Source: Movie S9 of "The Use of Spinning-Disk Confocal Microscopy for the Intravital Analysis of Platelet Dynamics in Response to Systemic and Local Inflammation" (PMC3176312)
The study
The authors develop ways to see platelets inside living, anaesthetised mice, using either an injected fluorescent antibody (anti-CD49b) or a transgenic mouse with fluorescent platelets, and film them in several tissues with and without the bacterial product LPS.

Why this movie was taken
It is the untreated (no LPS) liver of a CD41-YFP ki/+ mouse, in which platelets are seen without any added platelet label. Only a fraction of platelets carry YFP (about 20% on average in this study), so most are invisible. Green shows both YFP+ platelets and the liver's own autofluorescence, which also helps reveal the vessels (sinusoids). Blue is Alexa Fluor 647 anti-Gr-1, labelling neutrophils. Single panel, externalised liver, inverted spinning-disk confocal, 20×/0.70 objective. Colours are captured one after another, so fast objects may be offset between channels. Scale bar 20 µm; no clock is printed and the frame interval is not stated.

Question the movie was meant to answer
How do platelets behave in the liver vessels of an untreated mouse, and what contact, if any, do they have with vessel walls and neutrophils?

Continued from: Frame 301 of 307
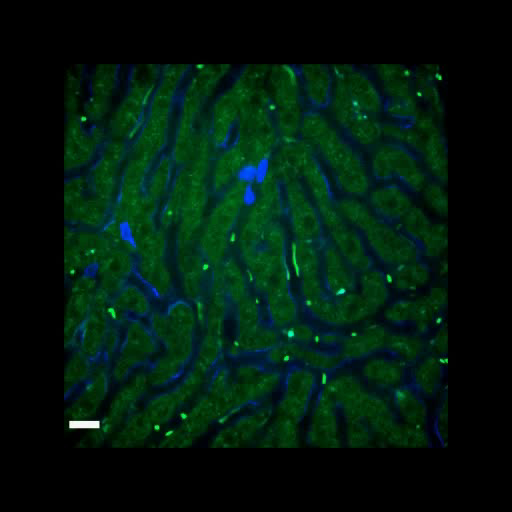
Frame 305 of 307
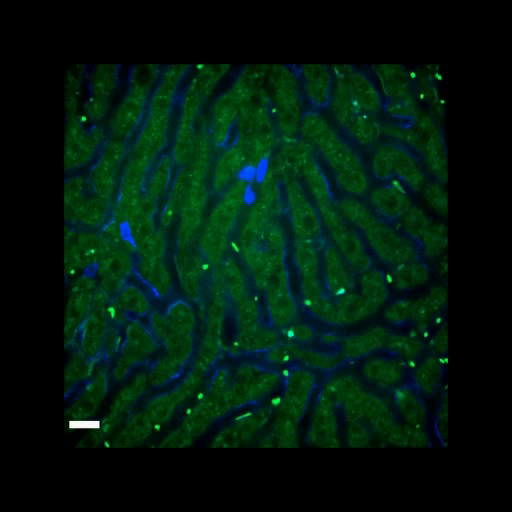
Slow flow is still carrying the remaining platelet away from the rounded neutrophil. In a single true update, the elongated YFP+ body advances about 6-7 µm along the same sinusoid and turns to a new angle. Another step in this direction, with the turn, fits a platelet carried by blood rather than bound. The short streak ahead of it has gone.

The fast platelets marked by the paired streaks in the long sinusoid have cleared, while a compact body farther along holds its place, probably on the wall. A streak with a brighter head, about 10 µm long, appears in a right-hand channel. In the lower sinusoids, a body about 5 µm wide, perhaps two touching platelets, is also new.

Another platelet now lies about 10 µm from the persistent broad-sinusoid spot, but separate from it, so no aggregate is evident. The four neutrophils stay lodged, and none holds a clear bright platelet, which is consistent with transient contact in this untreated liver.

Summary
Blood carries platelets through the sinusoids between hepatocyte plates, past a few lodged neutrophils. There is no clock, and each image is repeated for about six frames (51 distinct images), so times are frame numbers.

From frame 8 onward, compact YFP+ bodies come and go while streaks up to about 35 µm long mark probable fast platelets. A minority stay on the wall, some creeping several micrometres before leaving (frames 1–92). Others arrive during the movie and hold for a long time: in a lower sinusoid from 74 to 272, at the edge of the oval lumen from 140 to the end, and in a right-hand channel from 254 to the end. Several further spots, including the two followed in the notes, are present throughout and stay fixed in the tissue, so they could be bound platelets or granules.

Platelets touch or nearly touch neutrophils at frames 14–19, 62–91, 200–241 and 272–295, but no clear bright platelet remains on them at 305. From 272 to 305, YFP+ bodies drift slowly away from the rounded neutrophil, suggesting that blood still passes it.

A fourth neutrophil joins the pair at frame 266 and stays. No platelet aggregate grows.

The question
The movie answers this partly. In this untreated liver, most visible platelets flow or move slowly, and some bind the wall without recruiting others. Turnover at frames 8–32 shows the flow; the creeping spots that leave by 56 and 98 show reversible binding; bodies that arrive at 74, 140 and 254 and then hold show that longer arrest also occurs, since no granule could appear in this way.

Apparent neutrophil contacts are few and temporary. They could reflect narrowing, receptor binding or overlap in depth. On the fourth neutrophil, YFP signal slides toward the cell's outer end in 2–3 µm steps and then goes, as a platelet gliding over the surface would.

The movie itself contains no LPS comparison, but the paper's LPS-treated YFP liver (Movie S10) differs clearly: about 20–28 bright Gr-1+ objects against three or four here, and about 89% of YFP-channel bodies still in place at the next image against 58% here. Fields and sampling may differ, and fixed granules inflate both fractions.

Several things remain open. Most platelets are invisible, the frame interval is unknown, and granules resemble stationary platelets. The movie cannot give contact duration or rate, or exclude contact by YFP-negative platelets.

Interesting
1. The rounded neutrophil becomes a teardrop with its narrow end upstream and moves about 5 µm downstream relative to the tissue by about frame 176, then stops. It may be crawling with a trailing uropod or be tethered and stretched by flow. The change is fairly certain, the cause is not. In inflamed liver, CD44 and Mac-1 each support neutrophil adhesion, depending on the stimulus (PMC4330908); timed imaging with either blocked could test this.

2. The fourth neutrophil stops beside two others after the visible platelet has left. A narrow junction, local adhesion or neutrophil-neutrophil binding could retain it. Its retention is clear, but one event may be chance. Mapping arrest sites with labelled endothelium and all platelets labelled would test this.

3. Platelets downstream of the rounded neutrophil shift only about 2–8 µm from one image to the next, one of them tumbling, while streaks elsewhere cover 10–35 µm, probably within one exposure. A lodged neutrophil may locally throttle perfusion, moderately likely, although wall bonds or naturally slow flow are alternatives. Plasma tracers or microspheres, imaged before and after a neutrophil lodges, could test it.

